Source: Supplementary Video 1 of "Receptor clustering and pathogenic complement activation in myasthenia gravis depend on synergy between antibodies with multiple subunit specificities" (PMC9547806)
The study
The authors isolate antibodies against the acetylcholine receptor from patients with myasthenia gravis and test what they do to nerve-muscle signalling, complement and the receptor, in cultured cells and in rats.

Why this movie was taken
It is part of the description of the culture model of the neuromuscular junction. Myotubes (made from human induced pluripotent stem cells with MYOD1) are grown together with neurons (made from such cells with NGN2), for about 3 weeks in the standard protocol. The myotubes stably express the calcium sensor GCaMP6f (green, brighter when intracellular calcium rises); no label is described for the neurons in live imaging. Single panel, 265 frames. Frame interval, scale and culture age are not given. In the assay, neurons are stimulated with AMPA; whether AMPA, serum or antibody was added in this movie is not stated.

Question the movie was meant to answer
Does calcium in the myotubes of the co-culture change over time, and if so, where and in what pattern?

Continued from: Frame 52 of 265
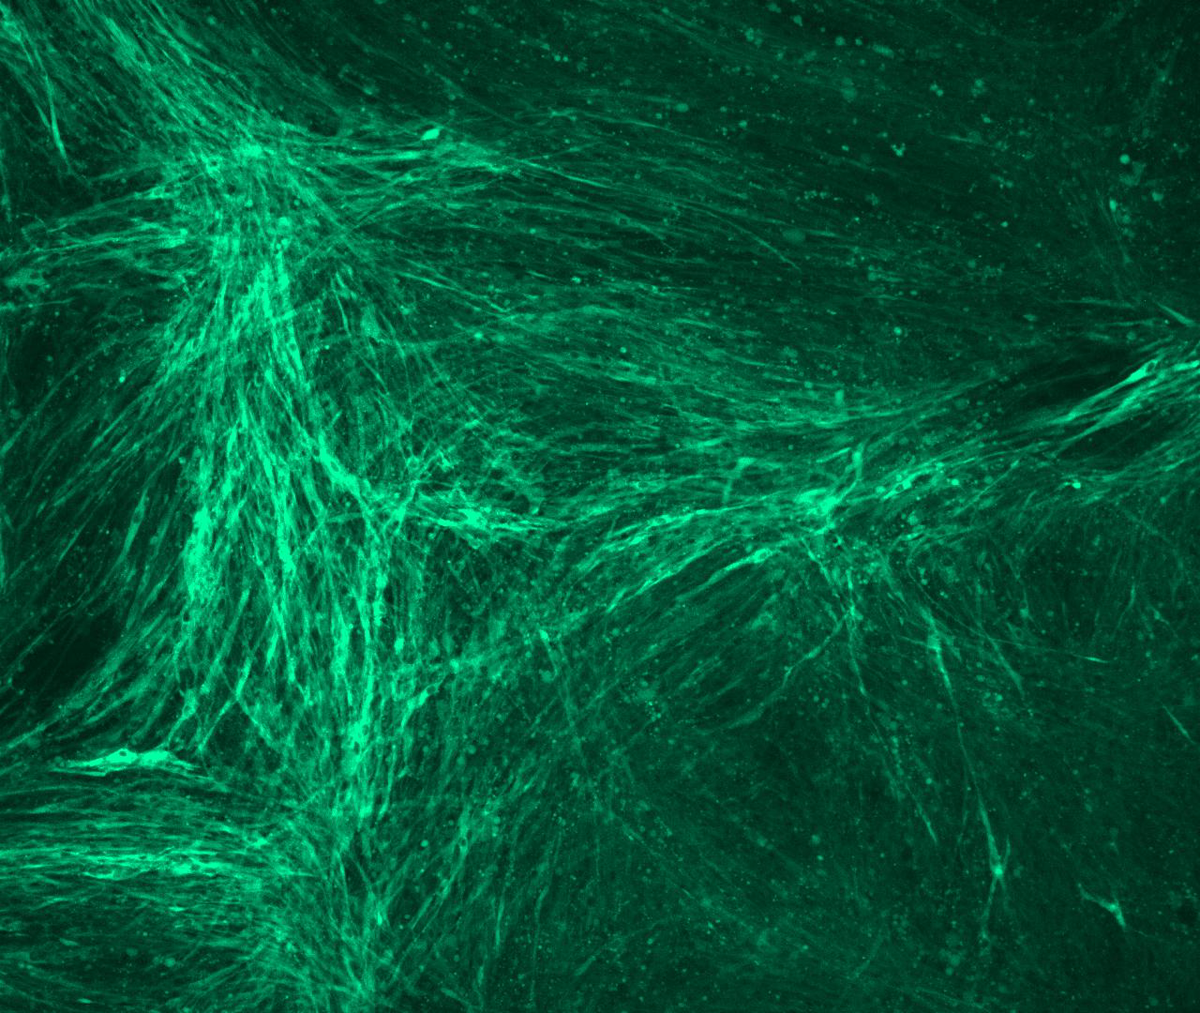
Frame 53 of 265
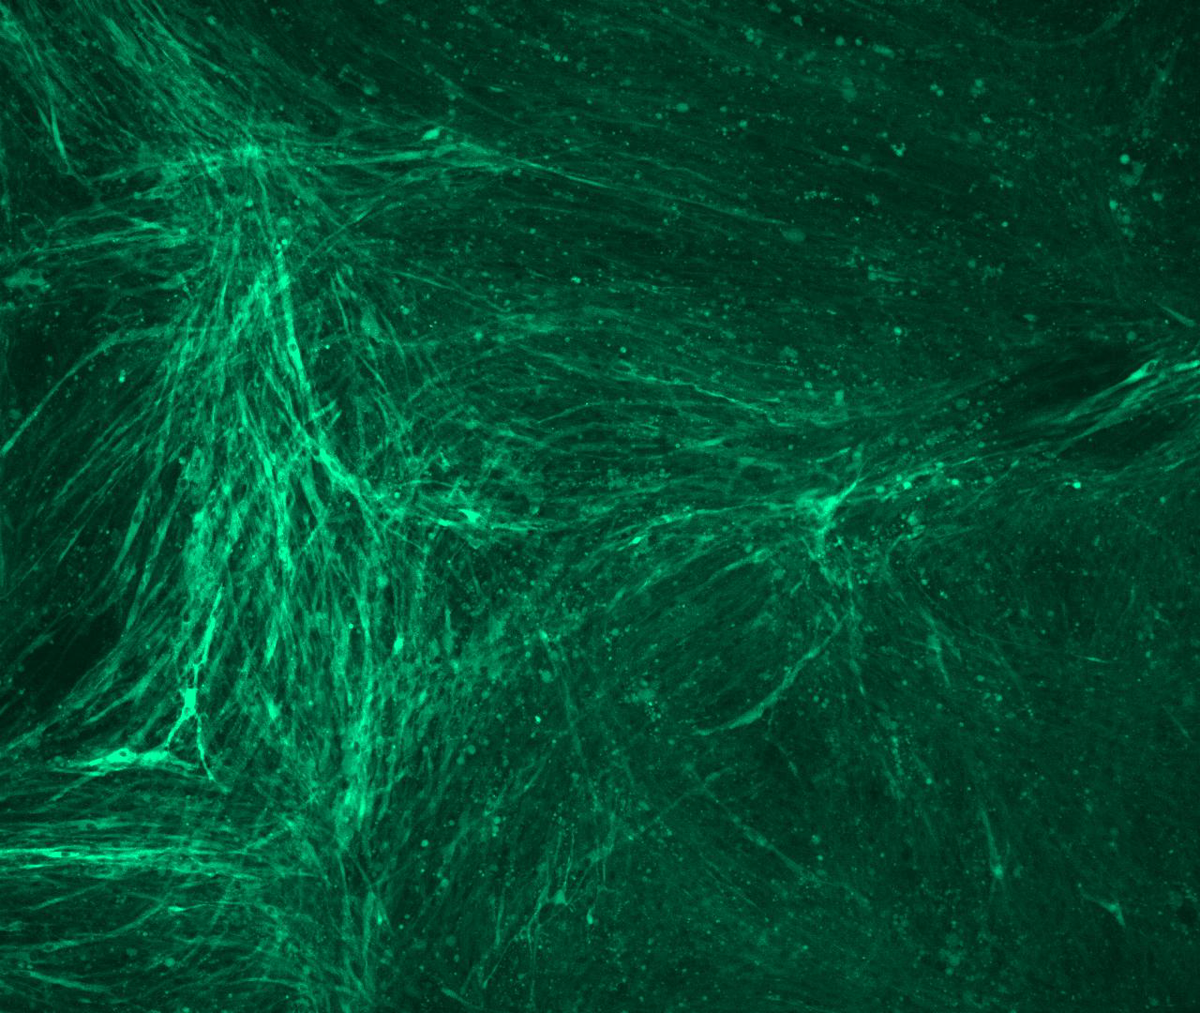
The slow group of myotubes is now clearing its calcium too: GCaMP6f drops most in the upper-left hub and the vertical bundle below it, where a merged mass separates into individual fibres. The central bundles, already low, lose more than half of what remained. At half-decay the hub and vertical bundle lag the centre by only about a frame to a frame and a half and do recover, so sustained calcium overload is unlikely. Later activation can account for most of the hub's lag, while the inner vertical bundle, which rose with the first cells, is more likely clearing slowly.

Individual cells are firing again against this decline. A branched cell at the foot of the vertical bundle newly stands out through its body and processes, and a curved fibre below the right-hand knot also rises, while round bodies hold steady. These cells evidently follow their own timing, through late synaptic input or intrinsic excitability. The branched one may be an unfused, sensor-expressing cell rather than a mature myotube.

The branched corner cell has finally dimmed, so its response was prolonged but transient. The knot and some lower-left fibres remain raised.

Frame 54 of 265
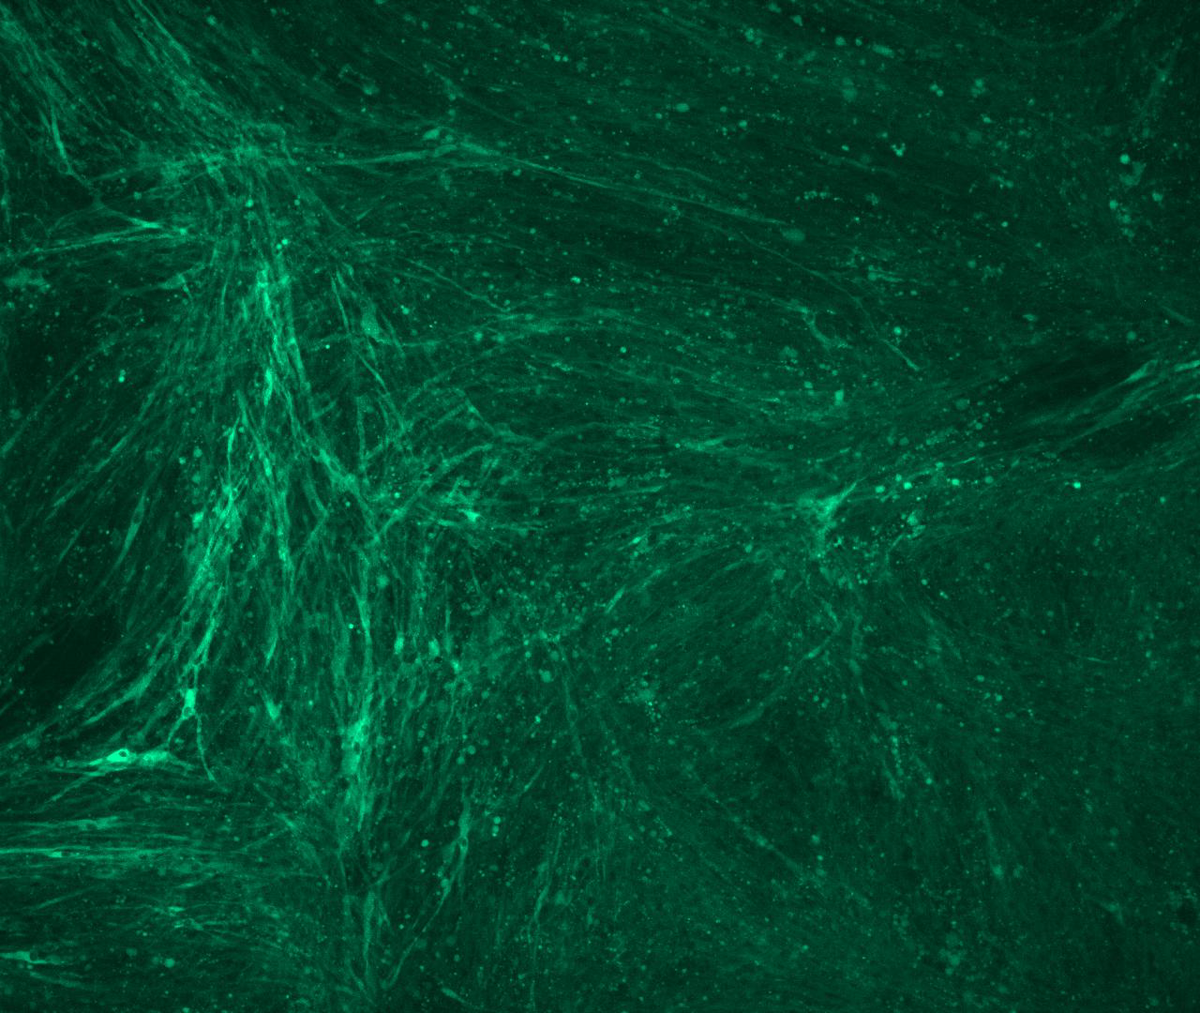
The slow myotubes are now completing most of their recovery: GCaMP6f falls sharply in the vertical bundle, in the fibres fanning off its left side and in the lower-left bundle, while the central bundles change little. Calcium clearance, probably mainly by SERCA, has therefore spread to nearly all the cells that joined the shared release. A few strands of the vertical bundle and its foot stay raised, through later activation, slower pumping or simply more sensor. The fibres keep their positions, so there is no sign of lasting contraction.

The branched cell at the foot dims along its processes but stays bright in its body, perhaps because thin processes have more membrane and pumps per volume. The curved fibre below the knot has gone dark within one frame interval.

New single-cell rises continue: a spindle-shaped cell below the vertical bundle and a thin fibre in the quiet upper region light up. Asynchronous activity thus survives the shared event, though its source, nerve or muscle, remains unresolved.

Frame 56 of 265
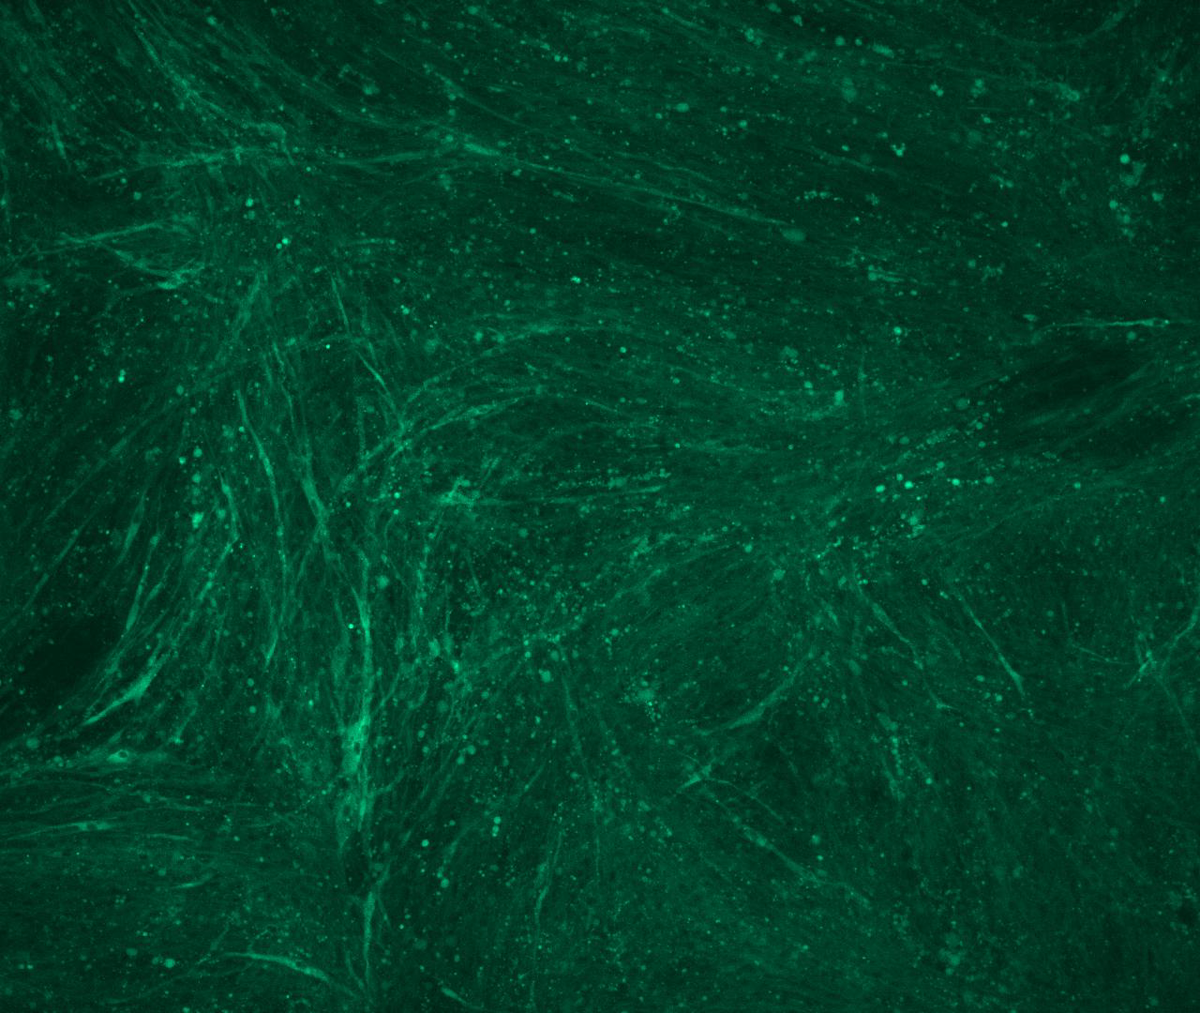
The shared calcium transient is essentially over, about seven frames after it began, and the myotubes are back to firing one by one. GCaMP6f falls most between frames 54 and 55 in the vertical bundle, then more slowly. The right-hand knot fades into the background by 56, and the branched cell at the bundle's foot loses its body signal by 55, so that too was transient. Most cells have evidently cleared their load without lasting overload.

Scattered cells on the dim side now take turns: a thin fibre near the margin, slender fibres below the knot and a branched corner cell light by 56, while a diagonal fibre left of the hub lights at 55 and is fading by 56. The lower end of the vertical bundle dims at 55 and brightens again at 56, so some cells there can probably release calcium again soon after the shared event. This argues against widespread, lasting receptor desensitisation only if these signals are nerve-driven; intrinsic muscle firing could also explain them.

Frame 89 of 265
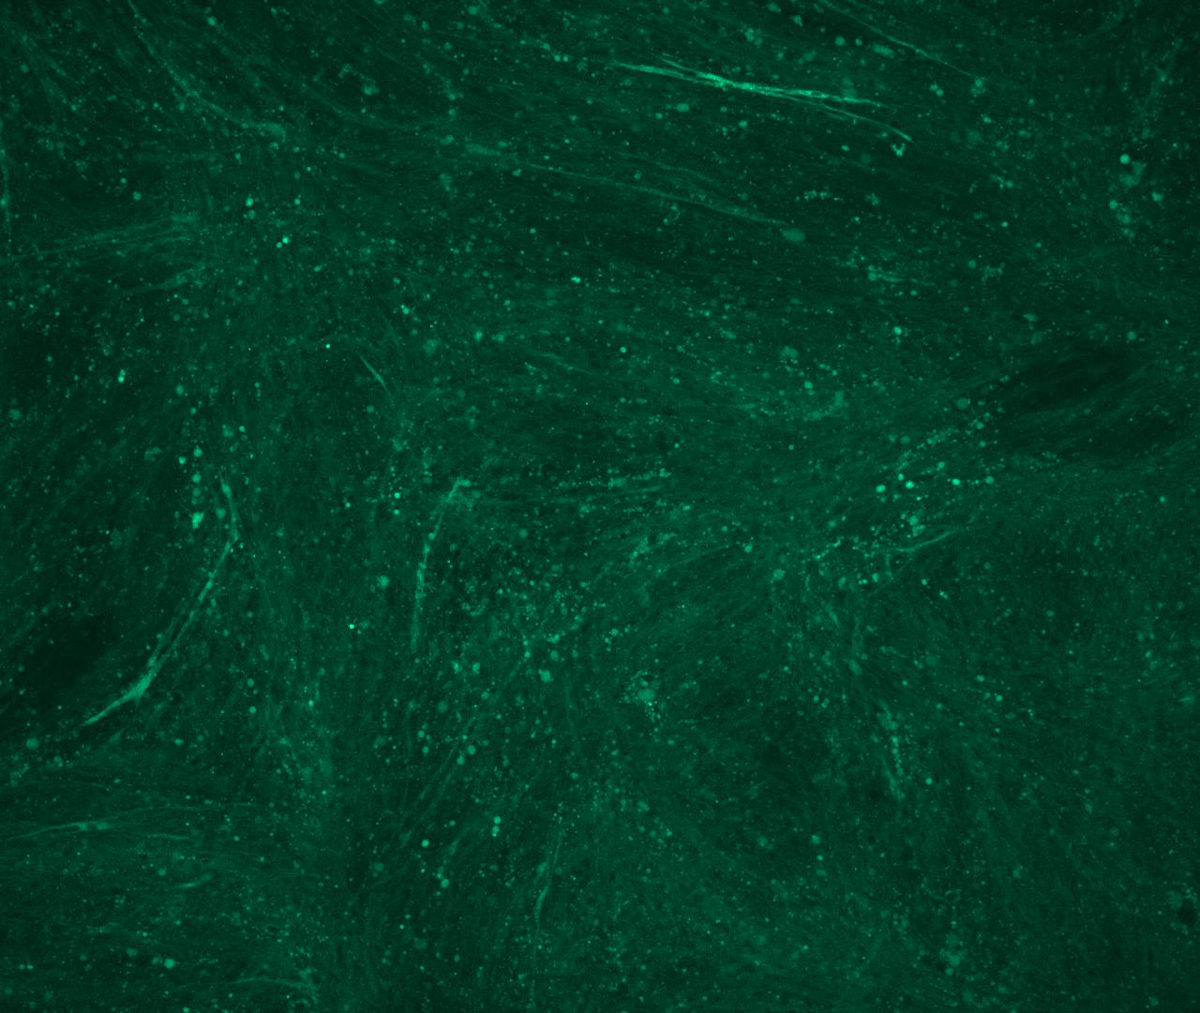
The myotubes have settled into a quieter state, with sparse single-cell releases and one local group event. The vertical bundle clears the last of its shared calcium load by about frame 58, so its tail outlasted what I called "essentially over" at 56. It shows no strong group release afterwards, so it may be refractory or simply lack drive.

The main event is at the right-hand knot: fibres converging on it begin to rise together at 83, peak at 84 and are back down by 86, while other bundles stay quiet. The same fibres had fired as a group at 46, just before the shared event, so they have recovered fully from it. A shared axon or electrical coupling could recruit such a group; a uniform bath stimulus is less likely.

Elsewhere cells take turns: a branched cell below the centre lights at 73, another in the lower corner at 78 and a Y-shaped one at 83, each for a few frames at most. By 89 neighbouring fibres in the quiet upper region light strongly, showing that they can release calcium. One long lower-left fibre stays bright throughout, through extra sensor or sustained calcium.

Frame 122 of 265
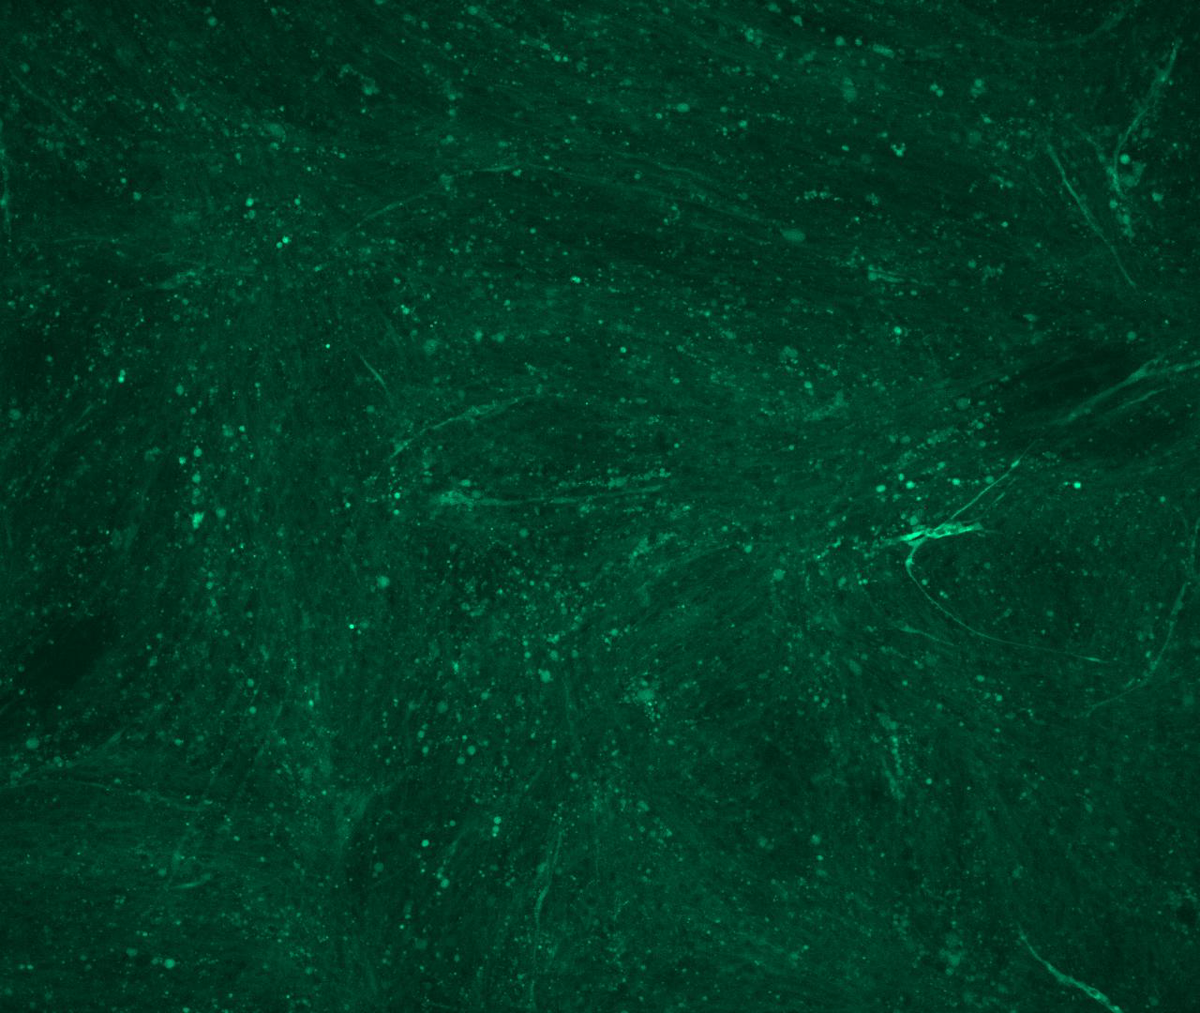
Myotubes are now recruited in small local groups as well as singly, with no culture-wide release. At 93 a set of parallel fibres in the quiet upper region fires together. At 94 a tight cluster below the upper-left hub, with strands fanning down its left side, lights as a group and is dark by 100. Fibres converging on the right-hand knot then rise together at 100 and are mostly down by 103. Their pattern closely matches the releases at 16, 46 and 84, so largely the same fibres are being recruited again. This suggests a functional unit, perhaps sharing an axon or coupled electrically.

Single cells fire between these events: a compact cell with a long process at 105, a long fibre left of centre at 111, and a branched cell at the knot at 121 and 122. At 118 and 119 almost everything is quiet, so each release is cleared.

The long lower-left fibre drops sharply after the cluster's event and is at background by 104, so its brightness was mostly raised calcium rather than extra sensor. The cluster also shows that part of the bundle below the hub is not lastingly refractory.

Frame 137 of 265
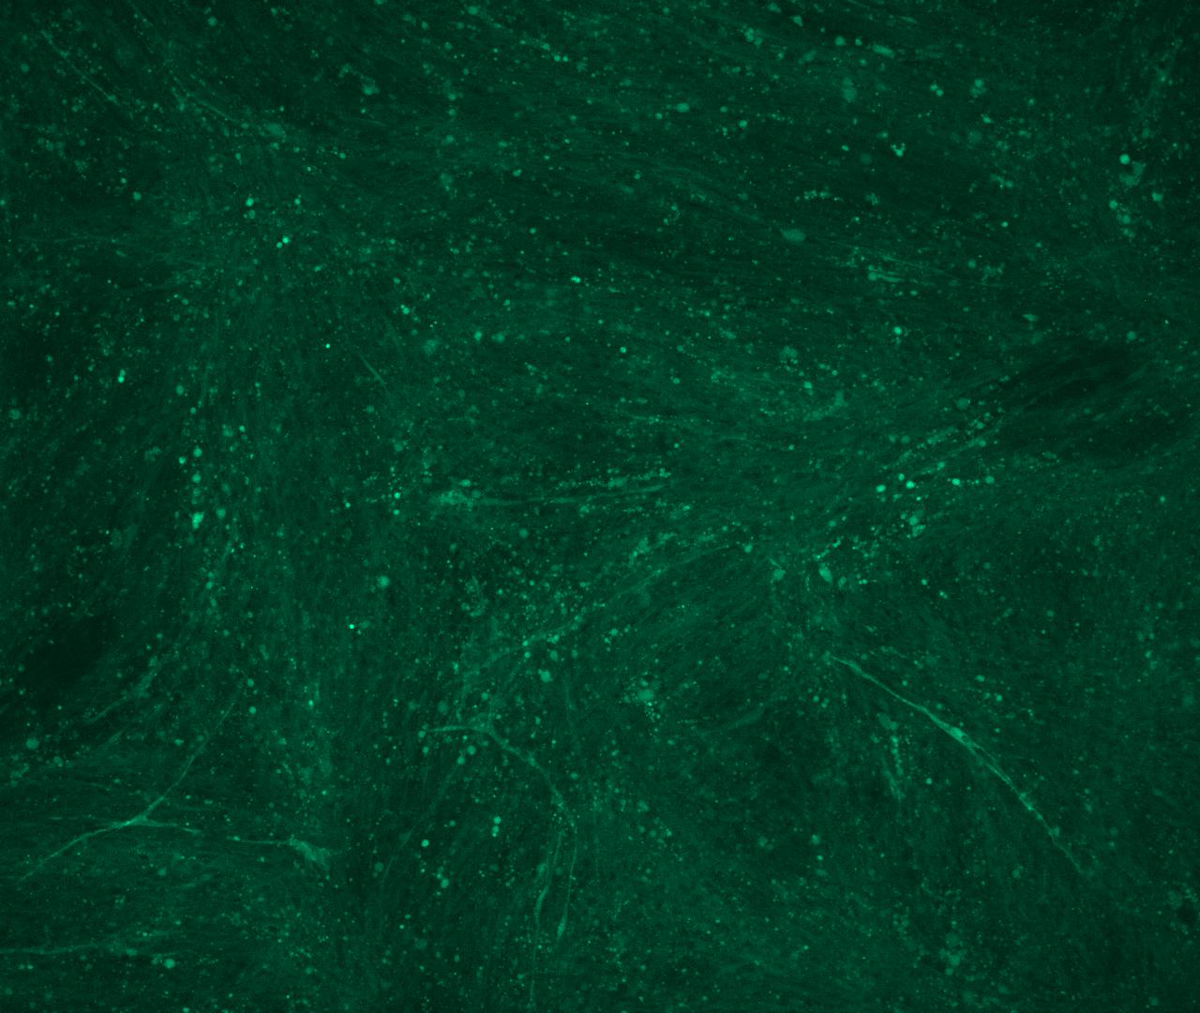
The myotubes stay in the sparse regime, with cells releasing calcium in turn and no culture-wide event in the frames sampled. The branched cell at the knot is dim by 125. A spindle-shaped cell near the lower margin, with fibres fanning above it, begins to rise at 125, is stronger at 127 and gone by 129. An angular cell left of centre fires intensely at 129 and is back to a faint outline by 132, and a curved fibre below the knot lights at 135 and is dark by 137. By 137 a long fibre below the knot and branched cells toward the lower left are up.

Brief releases in scattered cells fit intrinsic excitability or sparse nerve input better than a sustained agonist in the bath. The knot fibres show no group rise here, so their events at 83 and 100 probably do not reflect a regular pacemaker. The branched cells look neuron-like, but the sensor is described only in the muscle cells, so they are probably immature or branched myotubes.

